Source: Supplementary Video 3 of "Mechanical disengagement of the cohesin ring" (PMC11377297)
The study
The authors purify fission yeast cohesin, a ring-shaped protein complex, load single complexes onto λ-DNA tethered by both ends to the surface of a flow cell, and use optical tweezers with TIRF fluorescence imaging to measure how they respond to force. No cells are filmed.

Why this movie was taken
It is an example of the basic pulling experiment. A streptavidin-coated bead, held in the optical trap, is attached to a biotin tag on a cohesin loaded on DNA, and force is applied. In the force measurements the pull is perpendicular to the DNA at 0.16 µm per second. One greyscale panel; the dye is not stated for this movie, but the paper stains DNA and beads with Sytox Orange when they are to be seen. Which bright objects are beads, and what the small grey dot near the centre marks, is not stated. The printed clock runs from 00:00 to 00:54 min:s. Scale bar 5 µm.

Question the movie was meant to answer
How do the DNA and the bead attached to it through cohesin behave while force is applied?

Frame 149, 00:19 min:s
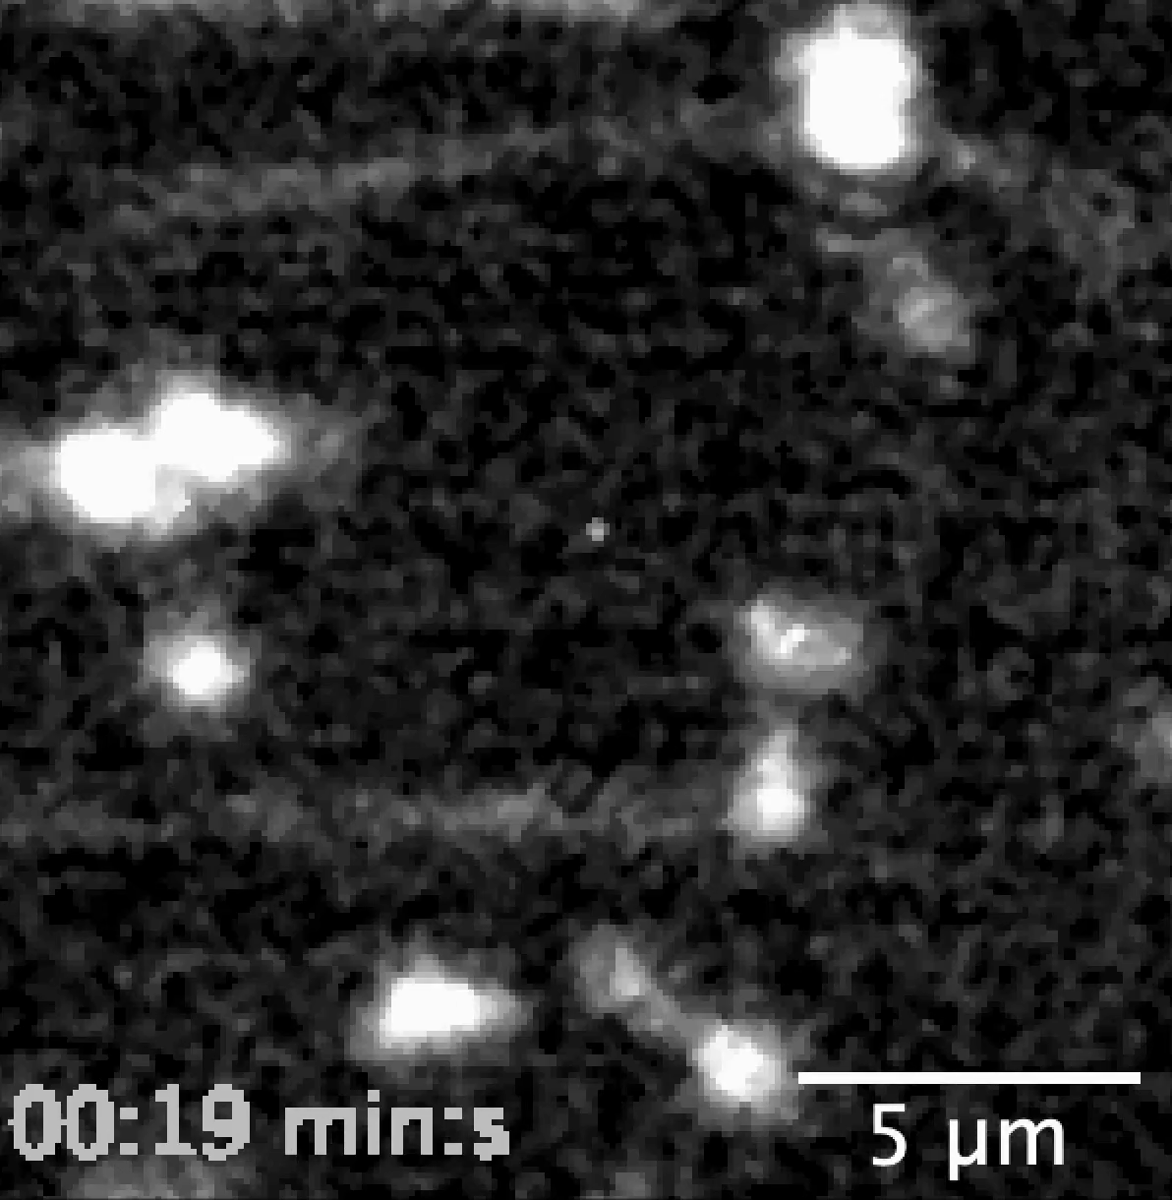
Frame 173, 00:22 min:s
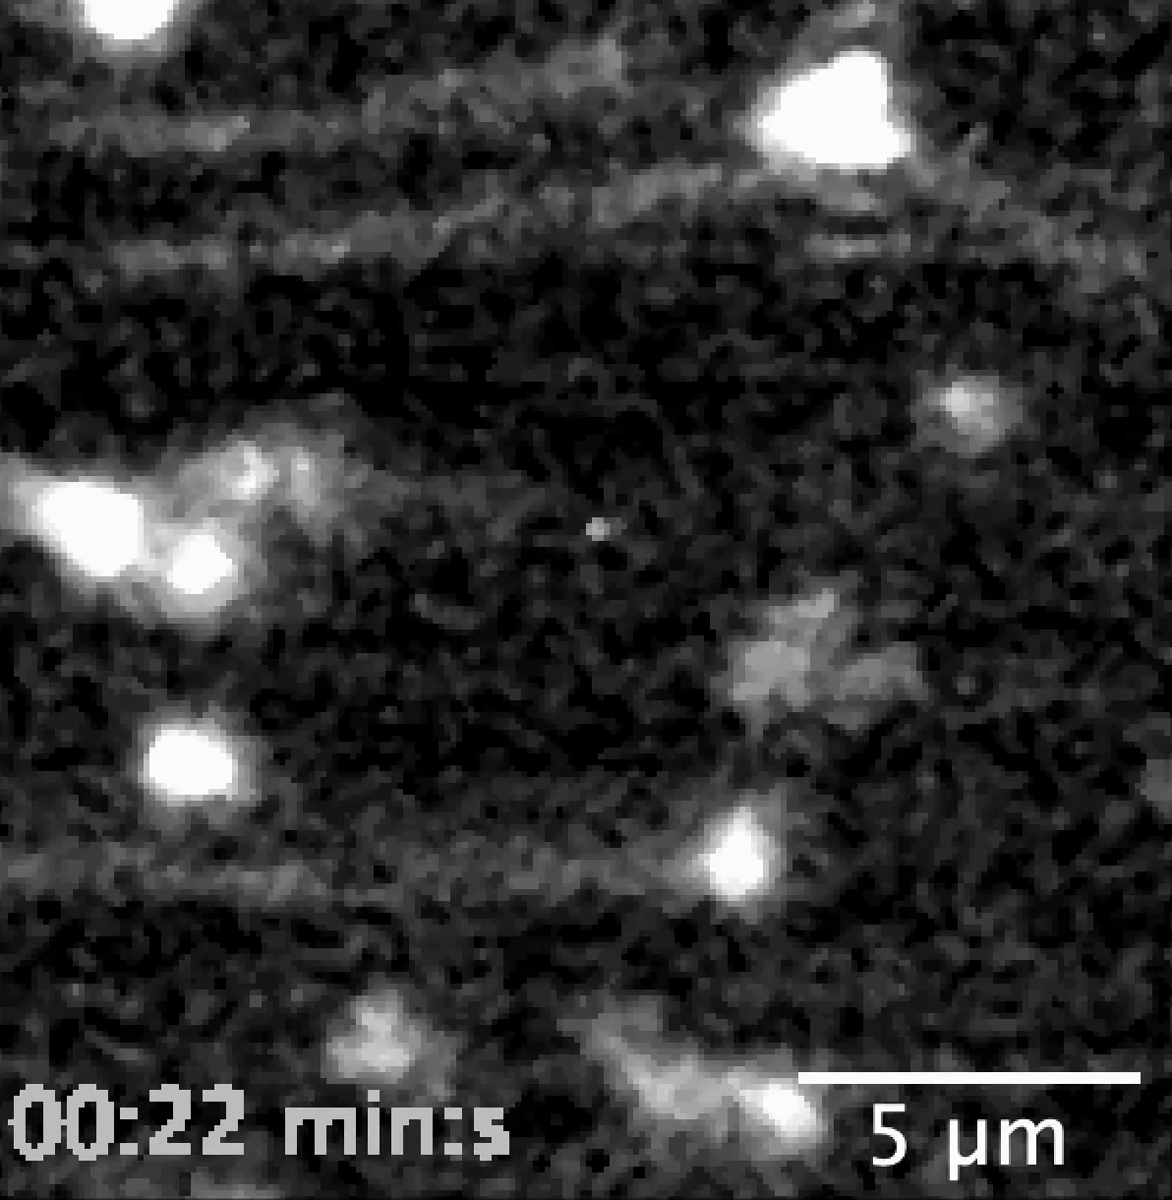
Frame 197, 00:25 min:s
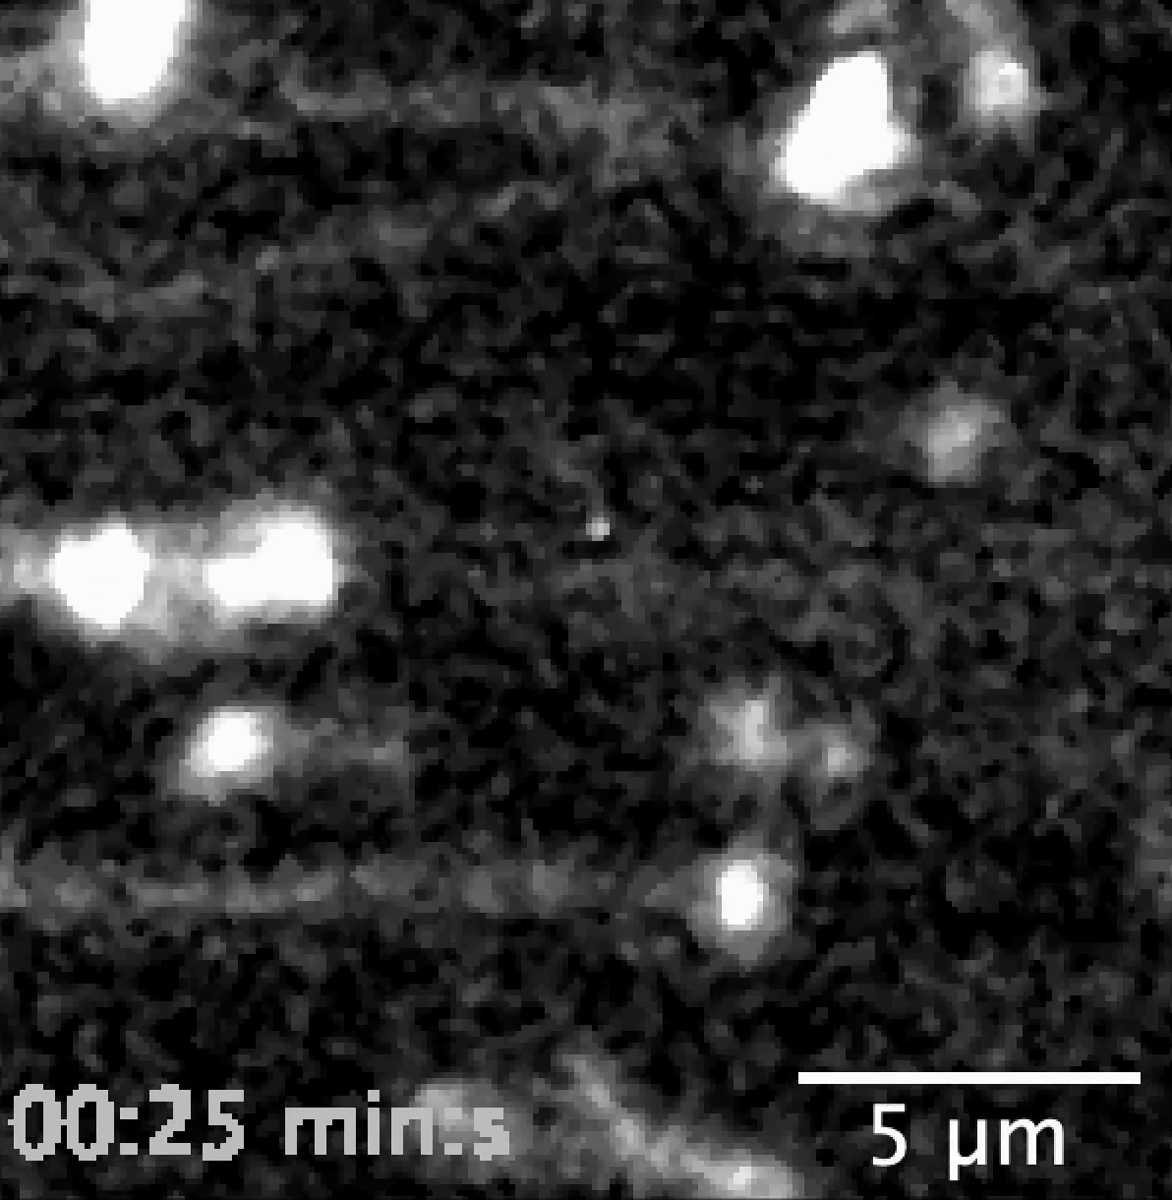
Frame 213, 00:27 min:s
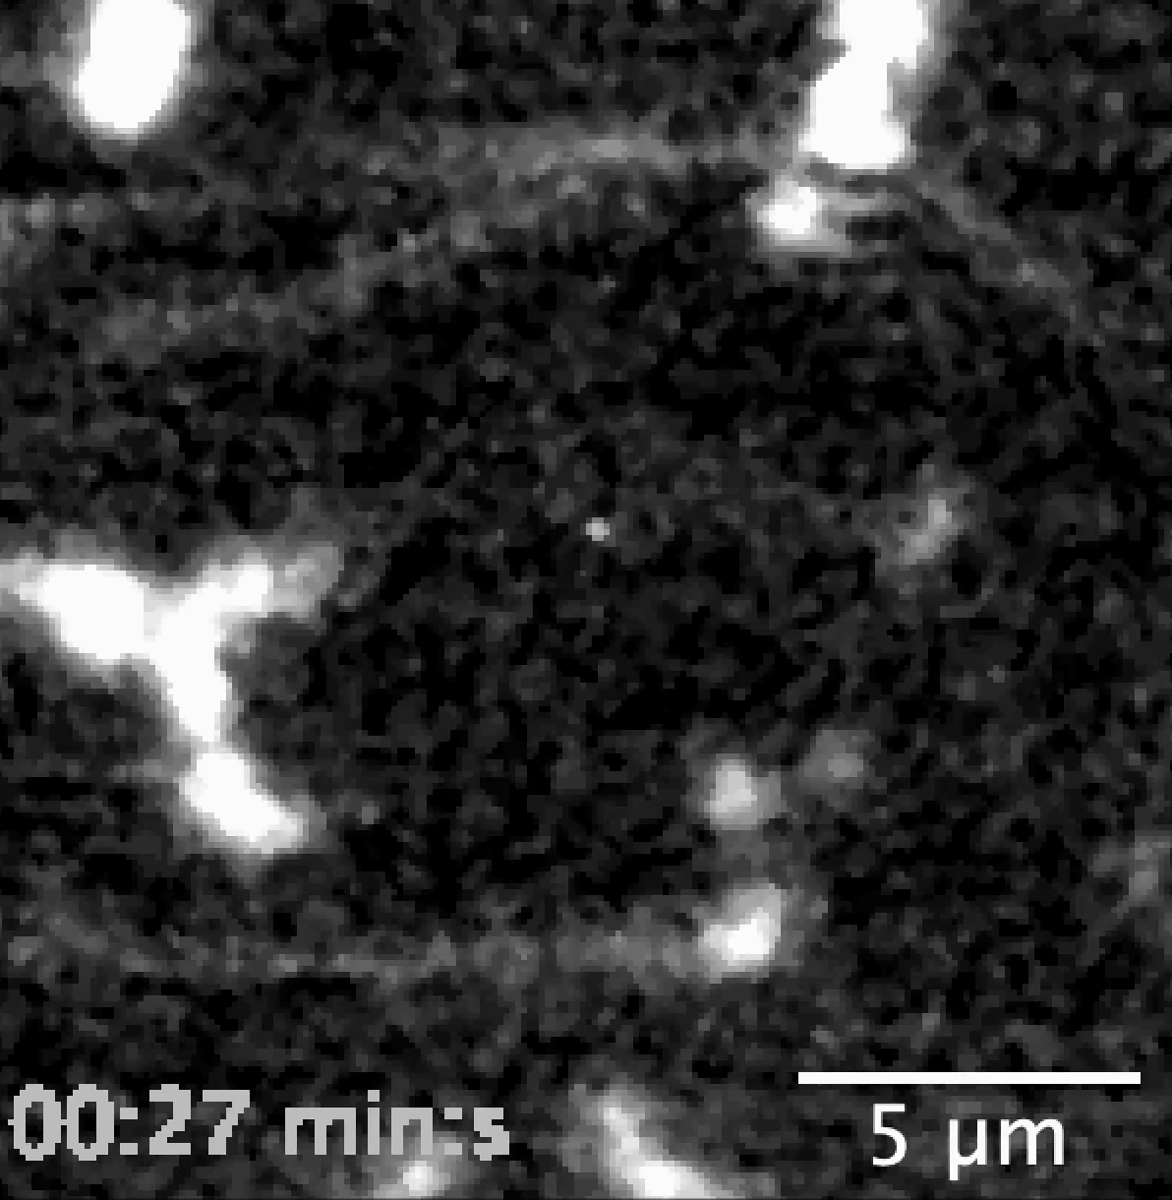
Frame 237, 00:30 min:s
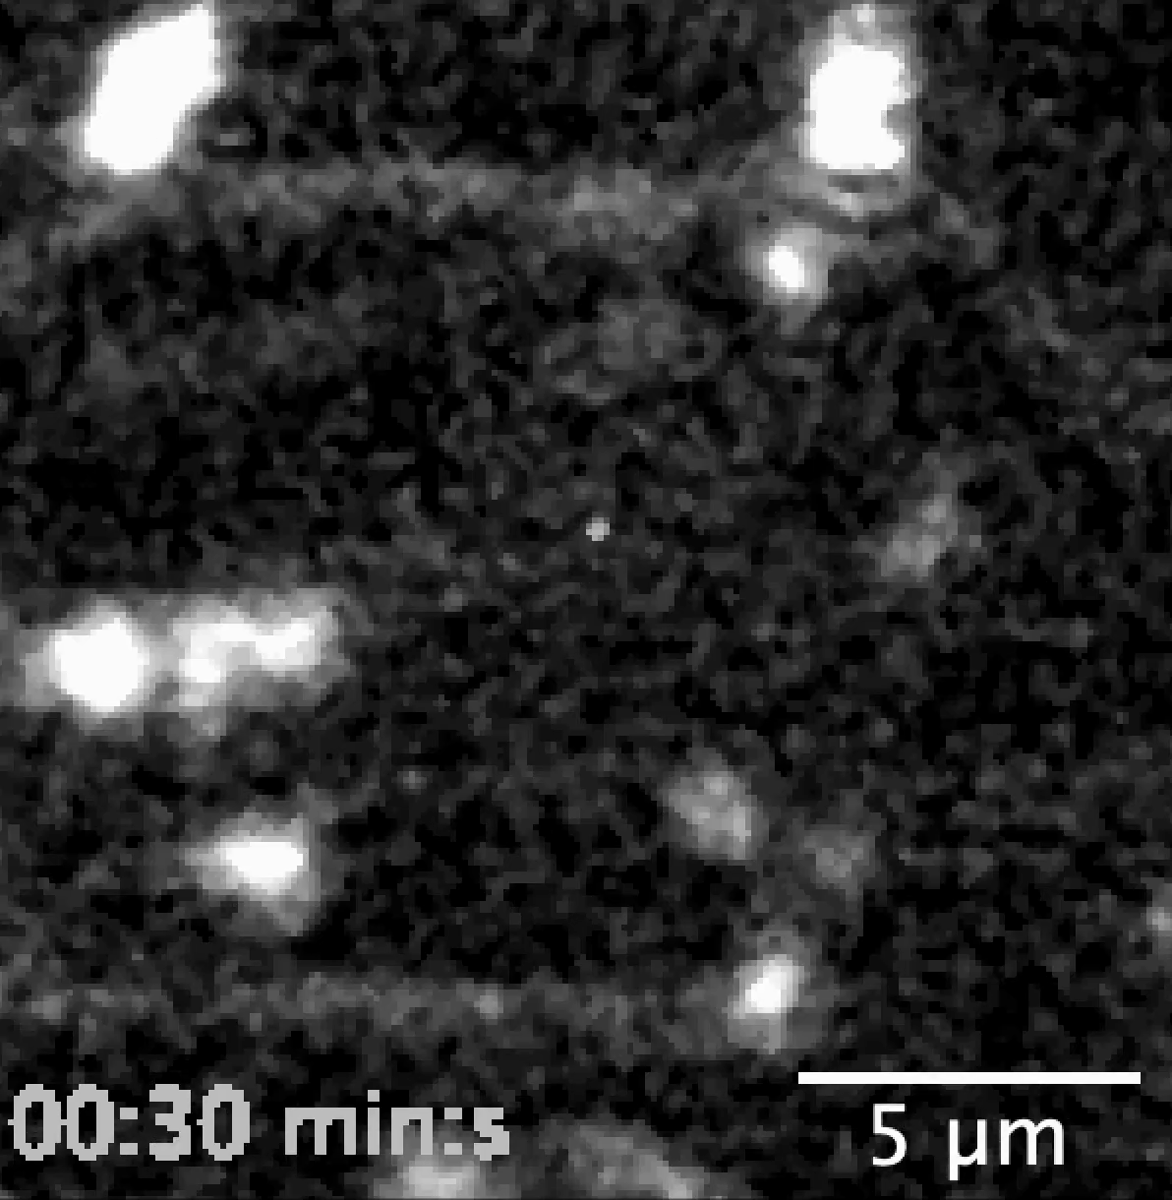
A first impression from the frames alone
DNA seems to pass from the long arm into the short arm during the pull, as a sliding link would allow. Seen, rough contact-sheet measurements by the printed bar: the bead faces a point about three quarters of the way along the anchor-to-anchor distance and keeps that axial position. At the start the short arm therefore spans about 25% of the straight path. By 00:51 the arms are roughly 9 and 14 µm, so the short arm is about 40% of the path, and both arms look thin and nearly straight. Inference: if the bead were stuck at one fixed DNA point near its starting fraction, the short arm would run out of DNA far earlier while the long arm stayed slack. A 9 µm arm with 25% of the contour needs a molecule of about 35 µm, or about 24 µm if the bar is 1.5 times too generous. λ-DNA is about 16.5 µm undyed. A ring that lets DNA run through would share out contour and tension. The notes treated cohesin and direct sticking as indistinguishable, but this geometry may separate them. Caveats: the bound point on slack DNA was not measured and could have started nearer 40%; heavy dye or local overstretching could lengthen the short arm; the short arm looked sharper than the long arm at 00:27, which suits a fixed point, although a shorter arm also fluctuates less at equal tension.

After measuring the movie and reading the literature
DNA may slip through the bead link
In one sideways pull, the link between bead and DNA seemed to start about 21% of the way along the DNA and end with the shorter arm holding about 42%, so DNA may have passed through the link, though a fixed grip or a second link letting go is not excluded; the paper already shows cohesin sliding along DNA.

The decisive test is missing. No mark on the DNA shows whether it runs through the link, and the paper's control with a bead fixed by covalent biotin is a force curve without images of the arms. The result is one pull.

If the link grips one point, each arm keeps its own DNA and the shorter runs out first. If it is a ring, DNA can run through and both arms tighten together.

The first reader's geometry holds. Late images show two straight arms meeting at the bead; the short arm is 26% of the path when pulling starts and 42% late. That rise alone proves nothing, because any off-centre bead pulled sideways gives it. The printed bar probably exaggerates lengths about 1.55-fold: with the stated speed the path is 16.2 µm, fully stretched λ-DNA. This cancels in the share.

One detail was wrong. For the first 11 images the bead fluctuated, apparently untrapped, at 21% of the anchor spacing, and only then sat at about 26%. A freely hanging bead should mark its contour fraction. A grip at 21-26% would stretch the short arm to 1.6-1.9 times its contour, which is implausible near 20 pN since this DNA melts at 65 pN. Transfer of DNA is the best reading, about 60%.

Several measurements point the other way. Mid-pull the short arm was the looser one, and its brightness per length was equal to or above the long arm's; both suit a fixed grip near 42%, with the early bead held off-centre by a surface spot or weak trap. A second rival is two cohesins on the bead, one letting go: the paper calculates about a quarter of beads with two and shows two-step ruptures. Nor is the link free: the untrapped bead moved about 13 px per image, far less than free sliding should give.

Of four other movies opened, Video 6 alone is informative, and it is mixed. Until about frame 210 its short arm was dim and straight beside a bright, wavy long arm, opposite to a grip at 50%. Afterwards the brightness ratio fell as for a fixed division. A discrete slip is not established: a gradual decline fits as well, and short-arm brightness fell where it should have risen.

The paper already says cohesin slides almost freely along DNA, and sliding bridges are known (PMC6881171). Its models draw cohesin centred. What remains is one probable case of arm sharing in a sideways pull and a probable scale-bar error. That cohesin is the part that slides is untested.

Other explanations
1. Fixed point already near 0.42, hidden by slack; about 22%. For: mid-pull widths and brightness. Against: an untrapped bead there should average x about 685, not 900, unless held by the dim surface spot beside it or a weak trap.
2. Two or more attachments, the first letting go during the pull (for example at 0.21, leaving one near 0.42); about 14%. It gives the same end state with no sliding. For: Extended Data Fig. 2a calculates roughly a quarter of beads with two cohesins, and 2c shows two-step ruptures; a reviewer raised multiple attachments for an earlier movie. No matching force curve is available for this movie. It could also explain the loss of long-arm brightness in Video 6.
3. Fixed point at 0.21-0.26 with overstretching or a longer molecule; about 2%. Against: checks.
4. Other (wrong anchor, second DNA also on the bead); about 2%. A second DNA crosses the long arm.
Scale-bar error is probable but cancels in the arm share. The trap taking the bead (f81-89) moved it only about 47 px, so cannot supply the whole change.

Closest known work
Nearest: PMC11377297 (source, opened): same system, near-free sliding along x; differs in not analysing arms during y pulls. PMC6881171 (opened by keyword): budding-yeast cohesin bridges between two λ-DNAs slide when pulled along x in a four-bead trap; authors suggest bridges may slide to the middle as molecules are extended, which is the same idea. Different geometry and species; no arm shares in passages read. PMC5167347 (opened by keyword): human cohesin diffuses at 1.72 µm²/s, pushed to DNA ends by flow; no bead. Left as new: only possible arm equalisation in a sideways pull, one case. Three searches.

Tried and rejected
Brightness as a contour meter in Video 3: contaminated, display clipped at black, and where usable it leans against sliding. Bead displacement as a force read-out: image saturated and merged. Surface clump as fiducial: it appears to move with the surface. Abrupt slip in Video 6 at f210-216: unmatched roughness test looked strong (short arm p=0.0007, long arm p=0.004), but in matched windows long arm p=0.71, short arm p=0.046; the wider long-arm window gives p=0.03; a line fits long-arm brightness as well as a step (109,415 against 114,467), and short-arm brightness fell (357 to 255) where a gain of DNA predicts a rise. Very early Video 6 (f98-121) ratio 1.84±0.57 opposes the later 0.5-0.7 but lies in bead glare. Video 6's left end shifts, so its scale was not used. My first draft said no fixed-attachment control exists; Extended Data Fig. 2d has one as a force curve.

